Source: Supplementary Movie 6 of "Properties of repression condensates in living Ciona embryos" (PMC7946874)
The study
The authors electroporate Ciona intestinalis (type A, also called C. robusta) zygotes with plasmids that express fluorescently tagged proteins in ectodermal cells under the Sox1/2/3 enhancer, then film the nuclei live. They study Hes.a, a repressor that binds DNA through its bHLH domain and works with the corepressor Groucho.

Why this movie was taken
It is a photobleaching (FRAP) test of Hes.a E22V,R28C, a mutant with two substitutions that eliminate DNA binding, fused to mNeonGreen. A companion movie does the same with wild-type Hes.a. One nucleus is shown as a maximum intensity confocal projection in a single panel. Colours are a look-up table for mNeonGreen fluorescence intensity, not different markers. The caption calls the labelled bodies droplets. The white rectangle marks the region that was photobleached. The printed clock runs from -4.038 s to 55.900 s over 248 frames, on average about 0.24 s apart; time zero is presumably the bleach, but this is not stated. Scale bar 2 µm.

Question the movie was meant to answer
How does the fluorescence of the mutant protein inside and outside the rectangle behave over time after photobleaching?

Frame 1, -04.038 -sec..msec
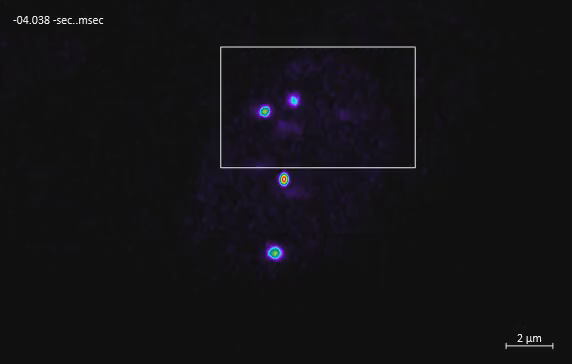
Hes.a is a bHLH repressor: it normally grips its DNA sites through the basic region and recruits Groucho to silence target genes. This ectodermal nucleus expresses a version whose two substitutions abolish DNA binding, yet the protein still gathers into four compact droplets, so direct DNA contact by the tagged protein is not needed to concentrate it here. Protein-protein contacts, perhaps with itself, Groucho or endogenous Hes.a, probably hold it together.

Before bleaching, the nucleus carries two droplets inside the rectangle and two outside, the brightest just beyond its edge. Each is roughly half a micrometre across, near the resolution limit, so roundness alone cannot show that they are liquid. Much dimmer mutant protein, with a few faint patches, fills the surrounding nucleoplasm. It is faint per unit volume, but that volume is large, so it could still hold a substantial share of the molecules.

Bleaching will destroy mNeonGreen fluorescence in about half the nucleus without removing the protein, exposing its traffic. If molecules exchange freely, the bleached droplets should regain signal while the unbleached pair dims as dark molecules mix in. If they are locked in place, the bleached pair should stay dark and its neighbours bright.

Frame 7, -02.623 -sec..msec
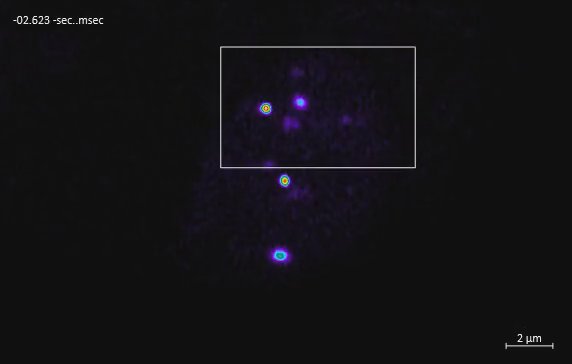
The mutant Hes.a stays in its pre-bleach steady state: over 1.4 s the same four droplets persist, and none fuses, splits or dissolves. This says nothing yet about turnover, since a droplet can look constant while its molecules exchange rapidly with the nucleoplasm.

The droplets jostle by up to about 0.3 µm and not as one rigid set. The two inside the rectangle end roughly 0.2 µm farther apart, so nuclear drift alone does not explain it. Probably they are being nudged within a soft, moving chromatin network.

The fainter patches noted earlier reappear at nearly the same sites from frame to frame, so they are probably real, weaker accumulations of the protein, perhaps smaller clusters, rather than noise.

Individual droplets flicker in peak brightness. The left one in the rectangle ends brighter, but unevenly; slight vertical movement between optical sections could do this without protein gain. Post-bleach recovery must exceed this flicker to count.

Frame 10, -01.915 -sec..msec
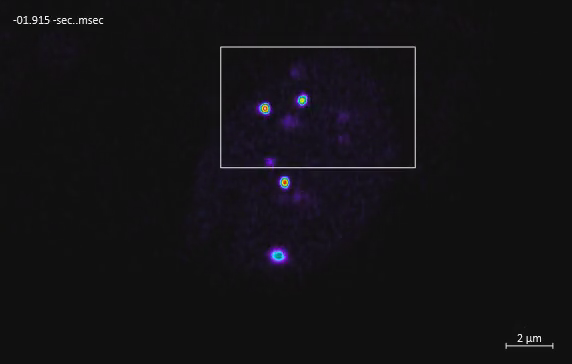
The mutant Hes.a remains in its pre-bleach state: all four droplets persist, but the right-hand one in the rectangle climbs steadily in peak brightness over 0.7 s while its outline tightens. A droplet recruiting protein should brighten without shrinking, so this one is more likely moving into better focus as it shifts within the nucleus; compaction of the same molecules is also possible. Its neighbours change little, which argues against a change in illumination or a nucleus-wide release of protein.

The same droplet moves roughly 0.15 µm farther from its left-hand partner, extending the independent jostling seen earlier, still with no fusion. The wider, dimmer droplet deepest in the unbleached half holds its place and intensity. The weak accumulations also stay near their sites, though one near the rectangle's lower edge sharpens only in the last frame, within flicker.

Because this droplet nearly doubles in apparent brightness unprovoked, its recovery should be judged by total signal, not peak alone.

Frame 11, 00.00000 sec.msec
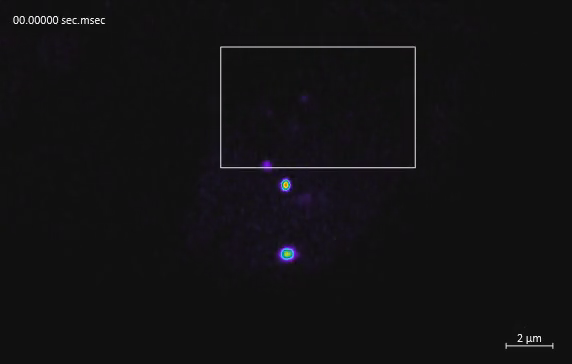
Bleaching has now happened, and time zero is the first view after it, about 1.9 s after the last pre-bleach one. The two mutant Hes.a droplets inside the rectangle have lost almost all their fluorescence, and the nucleoplasm and weak clusters around them are dark too. The protein itself should still be there: faint spots remain close to both droplet sites, most clearly the right-hand one. These could be molecules that escaped bleaching or the first bright arrivals; one frame cannot separate them.

The unbleached pair keeps its signal, so any loss from these droplets is still too small to see. The droplet by the edge dims slightly and the far one brightens while shifting about 0.4 µm; both changes fit the earlier flicker and focus shifts better than real transfer of protein. The unbleached nucleoplasm, however, is already dimmer, most clearly beside the rectangle. Freely diffusing molecules probably began crossing the boundary during the bleach, although stray bleaching light could contribute. It still outshines the bleached nucleoplasm, so mixing is not complete.

The small cluster on the rectangle's lower edge stays bright, probably because it straddles the bleach boundary, so it is a poor reporter of recovery.

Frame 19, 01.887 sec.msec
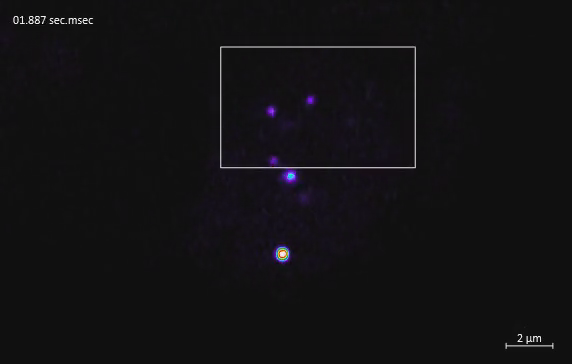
Mutant Hes.a is flowing across the bleach boundary, and the nucleoplasm shows both sides of the exchange. The bleached nucleoplasm climbs from roughly a fifth to two fifths of its pre-bleach signal by 1.9 s, while the unbleached nucleoplasm falls to about three quarters of its own. A matched gain and loss points to diffusion between the halves; mNeonGreen returning from a reversible dark state could add to the gain but not cause the loss.

The bleached droplets take up bright molecules more slowly, so at least some of their protein exchanges within seconds and without direct DNA binding. The left one leads, clearly brighter by 0.7 s, and the right-hand one catches up by 1.9 s, though both remain far dimmer than before bleaching. Gain at two separate sites is hard to explain by refocusing alone. A weak cluster between them brightens near 1 s, then fades, so it is not yet sustained recovery.

The unbleached droplets diverge: the edge droplet dims, as a donor might, but the far one brightens and tightens, so focus shifts still obscure any loss from the droplets themselves. The edge droplet and the small boundary cluster move roughly 0.4 µm in the same direction, perhaps carried by shared chromatin.

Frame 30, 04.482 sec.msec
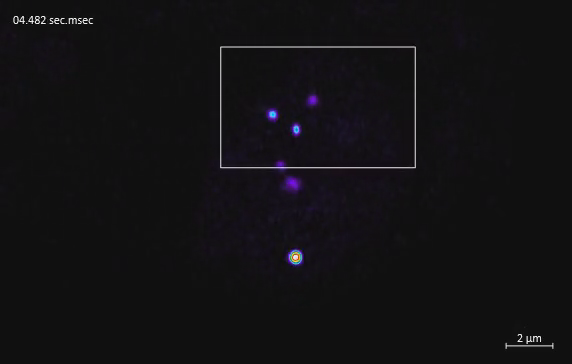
Exchange of mutant Hes.a between the halves continues, and the two nucleoplasms are nearly equal in signal by 4.5 s: the unbleached side has lost about a third of its pre-bleach fluorescence while the bleached side has kept gaining. The left bleached droplet brightens fairly steadily through about 4 s, lagging behind the fluid around it, as expected if dark molecules must leave before fluorescent ones can take their place. The right one blurs at 2.4 s, returns sharply by 2.8 s and ends dim and broad, so focus changes mask its recovery.

The weak cluster between them, previously too transient to count, becomes a distinct spot by 3.3 s and nearly matches the left droplet by 4.5 s. It probably existed before bleaching and is both refilling and moving into focus; a newly assembling droplet is possible but not demonstrated.

The edge droplet abruptly spreads and fades between 2.4 and 2.8 s, which is better explained by defocus or loosening than by gradual donor loss. The far droplet stays brightest, at a level near the top of the display range, while moving about 0.55 µm, farther than the bleached pair, so the nucleus is not simply drifting as a rigid body.

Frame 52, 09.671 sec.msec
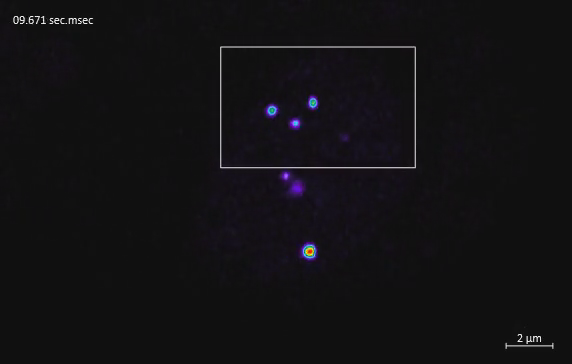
Mutant Hes.a has evened out through the nucleoplasm: from about 7 s the bleached and unbleached halves give the same dim signal, each at roughly half to three fifths of its pre-bleach level. The remaining change is in the droplets, which exchange more slowly with this mixed pool. The left bleached droplet gains more signal by about 7 s, then rises only slowly. The right one stays blurred until 6.1 s and is sharp by 7.1 s, too abrupt for exchange alone, so refocusing probably revealed recovery already under way; it then brightens slightly more.

Meanwhile the far unbleached droplet loses its brightest core between about 7 and 8.5 s and does not regain it, without obviously spreading. That is what bleached molecules replacing fluorescent ones would do, and the nucleoplasm now supplies such a mixture; focus could still account for part of the uneven decline.

The middle cluster persists as a distinct body, peaks near 8 s and then dims, while a fourth, very faint spot appears to its right from 8 s. That spot may be a small cluster refilling or entering focus.

The three main bodies in the bleached half do not fuse, and the left one keeps its distances to the other two, although the far droplet travels another 0.6 µm. Molecules therefore turn over while the bodies themselves persist.

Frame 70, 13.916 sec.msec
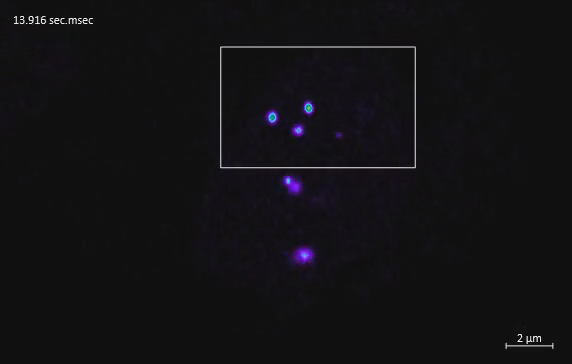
Recovery of mutant Hes.a has slowed to a near plateau. The left bleached droplet stays almost constant, and the right one dips around 11 to 12 s before returning to about its earlier level. The nucleoplasm is level across the old boundary, so the freely moving molecules have mixed. A droplet plateau below the pre-bleach level need not mean an immobile fraction, because bleaching also removed much of the nucleus's fluorescent pool.

The far unbleached droplet declines further, with sharp flicker on top: it fades to 12.3 s, rebounds at 12.5 and 13.4 s, and is broad and dim by 13.9 s. The rapid dips are mostly defocus, since exchange should not reverse like this. Yet even its rebounds reach only about three fifths of the signal it held at 2 to 4 s, so a slower loss of bright molecules to the mixed pool probably lies underneath. The middle cluster likewise blurs and sharpens without net gain.

The three main bleached-half bodies shift about 0.3 µm together toward the unbleached half, probably carried by shared chromatin or nuclear motion. The edge droplet and boundary cluster close to roughly 0.35 µm and overlap, but two peaks remain, so this projection does not show fusion.

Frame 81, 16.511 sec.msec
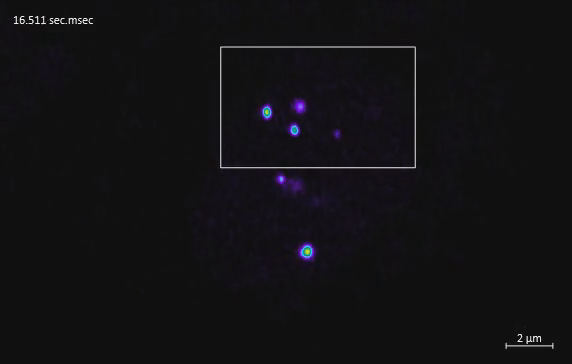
Mutant Hes.a may still be slowly refilling the bleached half, so "near plateau" was probably too early for the left droplet: its core rises a step further by about 15 s and stays higher. The middle cluster jumps in brightness within 0.5 s and then holds, which suggests refocusing has revealed signal it had already regained. The right droplet instead fades and finally blurs, probably leaving focus rather than losing its protein.

The far unbleached droplet stays broad and dim until 16.0 s, then becomes compact and bright within 0.5 s. Exchange with a partly bleached pool could not restore it so abruptly, so that dip was largely defocus. It does not return to its brightness of the first 8 s, however: now compact again, it carries little more than half of that signal. Lasting donor loss beneath the focus swings is therefore likely.

The boundary cluster and the faint, diffuse edge droplet separate to about 0.7 µm, so their overlap was a close pass or projection, not fusion. The right droplet and middle cluster likewise approach to roughly 0.8 µm and part, probably as flexible chromatin moves around them.

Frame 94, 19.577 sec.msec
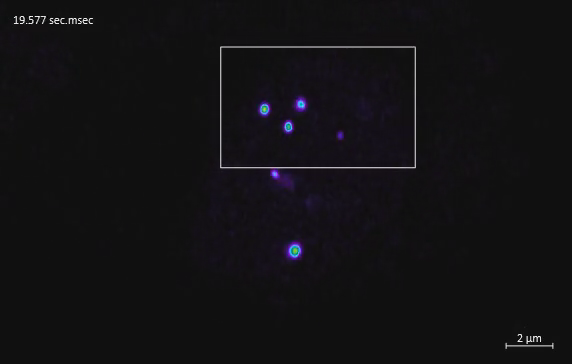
Exchange of mutant Hes.a has brought all three main bodies in the bleached half to a broadly similar, sustained signal. The right droplet sharpens, blurs and sharpens again within about 1.5 s, then stays compact from 17.9 s. This supports the earlier reading that it had left focus rather than lost protein. The left droplet and middle cluster only flicker, so any further refilling is now slow compared with the first seconds.

The far unbleached droplet dims slightly, flares at 18.6 s and falls back within a second. Even at the flare, probably its best focus here, it holds only about two thirds of its signal at 2 to 4 s, which strengthens the case that it has given up bright molecules to the bleached half. The edge droplet stays diffuse while its neighbours sharpen; it probably lies persistently out of focus, though loosening remains possible.

The far droplet moves about 0.5 µm and the boundary cluster about 0.35 µm toward the left droplet's side, while the right droplet barely shifts. Unequal motion without fusion suggests locally confined bodies in flexible chromatin, even without the mutant's own DNA binding.

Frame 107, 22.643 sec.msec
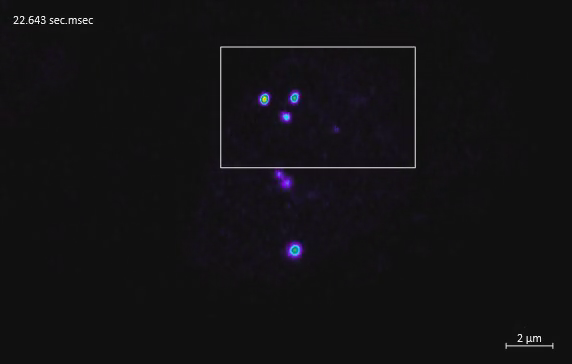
Mutant Hes.a keeps exchanging, and the left bleached droplet creeps up a little further: its core stays slightly brighter from about 20 s and now exceeds that of the far unbleached droplet. The far droplet's core flickers and is a little weaker by the end. This is the direction mixing predicts, but its drop is no larger than earlier focus swings, and it remains the wider body, so total protein need not be equal. In the other two bleached-half bodies, the one farther from the boundary sharpens while its neighbour blurs, with no clear net gain.

The edge droplet regathers into a small round spot beside the boundary cluster by 22.6 s, which makes defocus likelier than loosening, though it stays dim.

The three main bleached-half bodies move about 0.4 µm away from the unbleached half while the far droplet barely shifts. Their triangle tightens without fusion, so regional chromatin movement or nuclear deformation probably carries them, rather than whole-nucleus drift.

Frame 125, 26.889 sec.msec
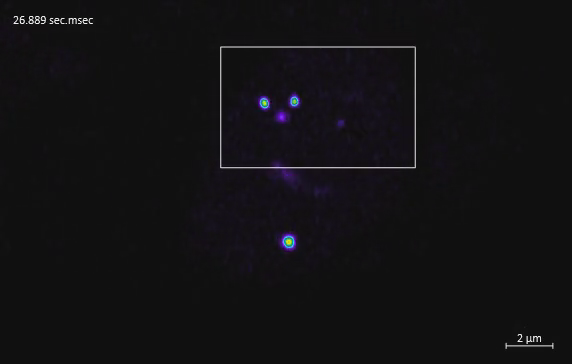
Mutant Hes.a looks close to steady in the bleached half: the left droplet and the body beside it farthest from the boundary flicker but end near their starting signal. Exchange probably continues, but once bright and dark molecules are mixed it no longer changes fluorescence. The third body there blurs, briefly sharpens at 26.2 s and blurs again, so its dimness is probably focus, not slower refilling.

The far unbleached droplet almost loses its core at 24.1 s, then rebuilds it over 2 s to brighter than before. The further small loss hinted at in the previous note was therefore probably focus, although the droplet still stays well below its brightness of the first 8 s. Its core now about matches the left droplet's, as expected if both draw on one mixed pool.

Beside the boundary, one member of the edge pair is sharp while the far droplet is blurred, then fades as that droplet sharpens. They probably pass through focus at different depths; protein transfer is less likely. The pair's final streak need not mean fusion, since both are diffuse. The far droplet moves about 0.45 µm toward the bleached half, whose two brightest droplets keep their spacing.

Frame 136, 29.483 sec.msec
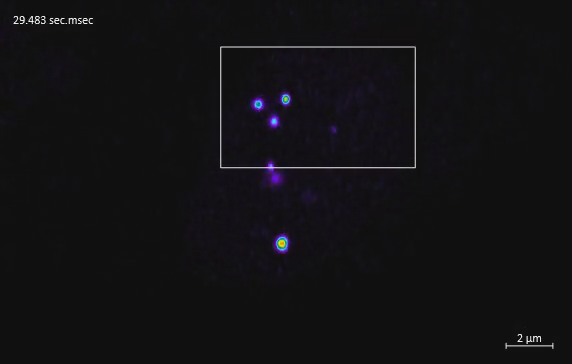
Mutant Hes.a looks near steady state across the nucleus, with no sustained gain or loss that points to further net exchange. The far unbleached droplet peaks at 27.4 s, dips by 28.3 s and is bright again by 29.0 s, so it shows no donor loss beyond that of the first 20 s. In the bleached half, the left droplet ends weaker while its partner dips and largely recovers. The third body stays blurred until 28.5 s, then becomes compact by 29.0 s, too abruptly for refilling; this supports defocus as the reason it looked dim.

The edge pair's streak resolves into two spots about 0.5 µm apart, confirming that the two bodies had not fused.

Nearly all the bodies, including the far droplet and the faint bleached-half spot, shift about 0.3 µm the same way. Unlike the unequal movements before, this is probably mostly whole-nucleus drift, although the third body also separates from its right-hand neighbour by about 0.2 µm.

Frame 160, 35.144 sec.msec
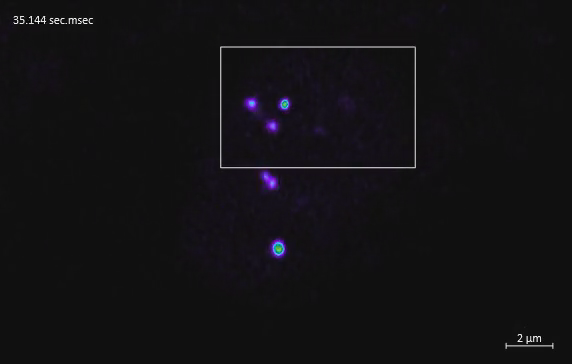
Mutant Hes.a remains near steady state, with exchange probably continuing but no longer changing the balance between bleached and unbleached bodies. The left droplet holds its recovered signal until about 33 s, then broadens and dims within a second while its partner stays sharp, so defocus is likelier than protein loss. The third body blurs from 31.4 s and partly regathers by 34.2 s. The far droplet keeps a strong core until 34 s and ends a little weaker, within its recent swings, so no further donor loss shows here.

The edge pair is diffuse at 32 to 34 s while the far droplet is sharp, then becomes brighter and more compact as the far core weakens, again fitting different depths. Its two lobes now sit about 0.4 µm apart and touch in projection, but fusion is not shown.

The left droplet and its partner separate by about 0.25 µm, so the bodies still move semi-independently, probably within flexible chromatin.

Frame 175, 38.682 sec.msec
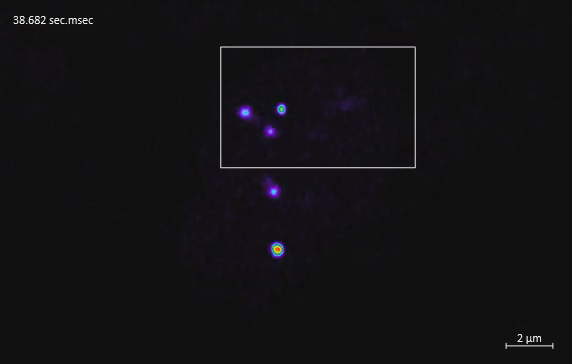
Mutant Hes.a shows no further net refilling of the bleached half, while the far unbleached droplet builds a stronger core by 37.5 s and holds it to 38.7 s. Mixing with bleached molecules cannot brighten a donor, and its outline tightens, so better focus is likelier than new recruitment. Even at this high point the droplet carries only about two thirds to three quarters of its signal at 2 to 4 s, so it has lost bright molecules that refocusing does not bring back. The nucleoplasm stays level and does not fade over this stretch, which argues against imaging-induced bleaching as the main cause of that loss.

The left bleached droplet partly regains its core, supporting defocus in the previous dip, and its partner dips only briefly. The third body blurs, then regathers. The edge pair separates to about 0.55 µm, ruling out fusion at the earlier contact. One member ends sharp alongside the bright far droplet, so their alternating focus is not strict.

The left droplet moves about 0.5 µm toward the unbleached half, its neighbours about 0.3 µm and the far droplet hardly at all, probably reflecting local chromatin motion or nuclear deformation.

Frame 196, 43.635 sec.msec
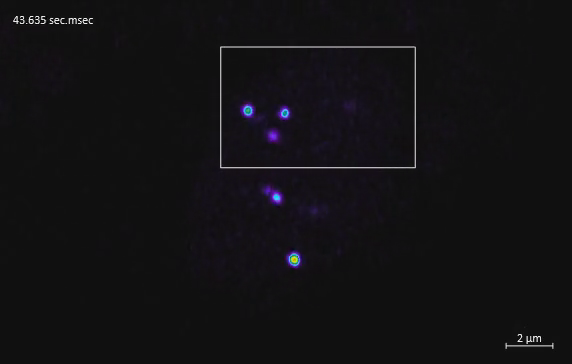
Mutant Hes.a shows no sustained net exchange between the halves. In the bleached half, the left droplet spreads into a dim blur at 42.0 s and is compact and as bright as its partner by 42.9 s; such rapid regathering fits a brief loss of focus better than protein leaving and returning. The partner stays steady until a slight final dip. The third body and the brighter edge-pair member both sharpen at 39.6 s, weaken at 40.3 s and sharpen again at 41.0 s, probably because nuclear or chromatin motion carries them through focus together.

The far droplet's core drops modestly by 42.0 s and stays lower. Late mixing or imaging-induced bleaching could contribute, but the change lies within its earlier swings.

That droplet travels about 0.8 µm, mainly sideways, while the bleached-half bodies shift only 0.1–0.2 µm. This is too unequal for simple nuclear drift; local chromatin motion, nuclear rotation or deformation could explain it. The edge pair remains two bodies about 0.5 µm apart.

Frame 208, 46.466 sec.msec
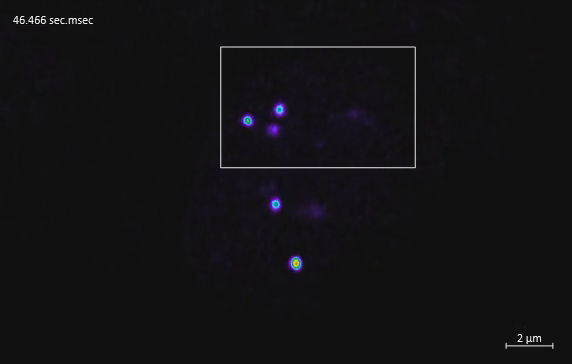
Mutant Hes.a still shows no net transfer between the halves, and the late drop in the far unbleached droplet now looks reversible. That droplet broadens and loses its core at 44.6 s, then rebuilds it by 46.0 s to at least its starting brightness. Mixing with bleached molecules could not do this, so defocus probably caused the dip and the lower signal in my last note was not lasting loss.

In the bleached half, the left droplet brightens slightly and falls back. Its partner dims and returns twice within two seconds, while the third body sharpens until about 45 s and blurs again. Because they do so out of step, independent movement in depth is likelier than a shared supply of protein.

The left droplet moves about 0.4 µm toward the unbleached half, while the third body moves about 0.25 µm the opposite way. The three draw closer without fusing, whereas the main edge body moves away from them. Opposite motions rule out simple drift and fit flexible chromatin or nuclear deformation. The edge body's companion fades, but no merger is visible.

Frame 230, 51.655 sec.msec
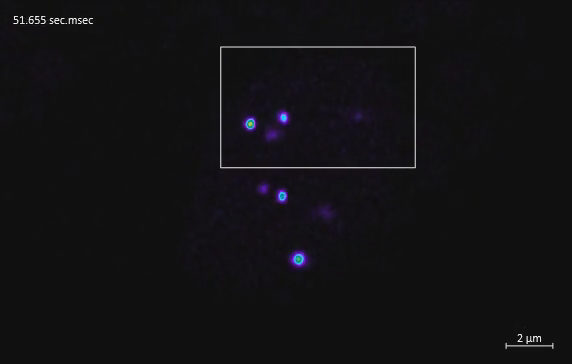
Mutant Hes.a is still near balance between the halves, although the left bleached droplet holds a stronger core from about 48 s to 51 s before easing slightly. Slow refilling could contribute, but its partner and the third body do not rise with it, so better focus is likelier. The far unbleached droplet loses its core by 49.1 s while widening, rebuilds it by 50.7 s and weakens again. These reversible dips are focus, but its rebuilt core holds only about half its signal of the first seconds, and the left droplet's core ends brighter. Earlier donor loss thus persists; whether it is still growing cannot be told.

The edge body's companion reappears as a separate spot about 0.9 µm away, so its earlier fading was not a merger.

The bleached-half bodies move 0.2–0.4 µm toward the unbleached half, while the edge body and far droplet move about 0.4 and 0.2 µm toward them. This convergence without fusion cannot be simple drift; the nucleus is probably deforming or tilting, or chromatin is shifting locally.

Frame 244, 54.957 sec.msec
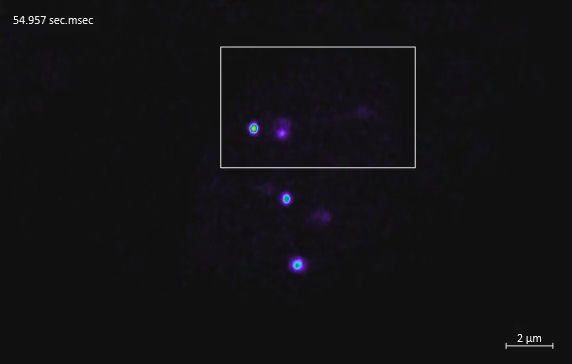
Mutant Hes.a remains near balance between the halves, and the left bleached droplet still holds its recovered signal at about 55 s, with a core at least as bright as the unbleached bodies. Protein that cannot bind DNA can therefore refill a persistent droplet and keep it filled, although core brightness alone does not give the fraction exchanged.

The left droplet's partner spreads and dims by 52.8 s and stays blurred, while the third body nearly disappears at 53.8 s, then sharpens by 54.5 s. They draw from about 0.9 to 0.4 µm apart and overlap, but two peaks remain, so fusion is not shown. Movement to different depths is likelier than protein passing between them.

The far droplet loses its core by 53.8 s and mostly rebuilds it within about a second, too reversible for donor loss. The brighter edge body stays compact while its companion fades, without visibly merging. Nearby bodies thus keep moving semi-independently, probably in flexible chromatin.

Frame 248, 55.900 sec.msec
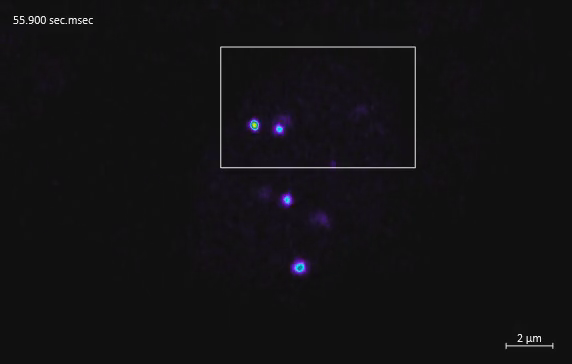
Mutant Hes.a ends the recording near balance between the halves. The left bleached droplet keeps a core at least as bright as either compact unbleached body, apart from a single-frame dip, yet it carries only about two thirds of its own pre-bleach signal. The far unbleached droplet is steady over this last second but far below its early brightness. Gain inside and loss outside have thus met at a shared, lower level.

The two overlapping bleached-half bodies blur into one patch at 55.2 s. They then resolve into a compact spot, brighter by 55.9 s, and a diffuse neighbour about 0.4 µm away, so they had not fused. Refocusing at different depths explains this better than protein transfer. The left and far droplets shift about 0.1 µm in opposite directions, consistent with the semi-independent motion seen before.

Overall, mutant Hes.a mixes through the nucleoplasm in about 7 s and re-enters persistent bodies over several seconds without its own DNA binding, probably through exchangeable protein contacts. Since bleaching removed a large part of the fluorescent pool, the incomplete return does not call for a large immobile fraction, though focus changes prevent an exact one. Comparison with wild type is needed to show whether DNA binding slows exchange.

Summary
Hes.a normally represses genes by binding DNA and recruiting Groucho. This mutant cannot bind DNA, yet before bleaching (-4.0 s) it is concentrated in four compact droplets within dim nucleoplasm, probably held by protein-protein contacts. By 0 s, the two droplets in the rectangle have lost nearly all their fluorescence, and the nucleoplasm around them most of its signal. The nucleoplasm responds first: the bleached side refills while the unbleached side dims, and the two match by about 7 s. The droplets follow more slowly, probably by exchanging dark molecules for bright ones from this pool. Signal returns at the left one by 0.7 s and the right by 1.9 s; a third body joins them from about 3–4 s. The left droplet is half recovered by about 3–4 s and creeps up until about 20 s. The far unbleached droplet falls from its peak at 2–8 s and never regains it. Rapid focus swings overlie these trends. Bodies move semi-independently without demonstrated fusion. Molecules therefore turn over within bodies that persist for about a minute.

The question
Largely answered. Inside the rectangle, mutant fluorescence falls at 0 s, returns within seconds (1.9 and 4.5 s) and persists; the left droplet levels off at about two thirds of its average pre-bleach signal (22.6 and 55.9 s). Outside, fluorescence falls reciprocally: the unbleached nucleoplasm drops to about three fifths of its starting level by 9.7 s, and the far droplet, very bright at 4.5 s, reaches at most about three quarters of that signal even at its later best (38.7 s). The edge droplet, compact again near 55 s, holds about two thirds of its pre-bleach signal. All end at a similar fraction, as expected when bleaching removes part of a freely exchanging pool, so no large immobile fraction is needed. Exact values remain uncertain because of focus changes and the colour-coded display.

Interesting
1. Nearby bodies move unequally and pass close without demonstrated fusion, for example between 52 and 56 s. They may be tethered to flexible chromatin through partners, despite lacking their own DNA binding. Yet a companion movie (Supplementary Movie 9) shows two droplets of this mutant merging, so any tether is not absolute. Confidence is moderate for independent motion, low for tethering. Fast volumetric imaging with labelled chromatin, or with Groucho binding disrupted, would test this.

2. The third bleached-half body is only a faint patch nearby at -4.0 s but a distinct spot by 4.5 s. It could be an existing body entering focus (likelier) or a small cluster growing into a droplet (low confidence). Tracking total three-dimensional signal without bleaching would distinguish these.

3. Droplets lag the nucleoplasm on both sides of the boundary, so release from the droplet rather than diffusion across the nucleus may limit exchange (moderate confidence). In the companion wild-type movie (Supplementary Movie 5) the nucleoplasm also evens out, but the bleached droplets are still regaining signal near 60 s. DNA binding may therefore slow release, though this compares one nucleus of each (low confidence). Volumetric recordings of many nuclei would test it.

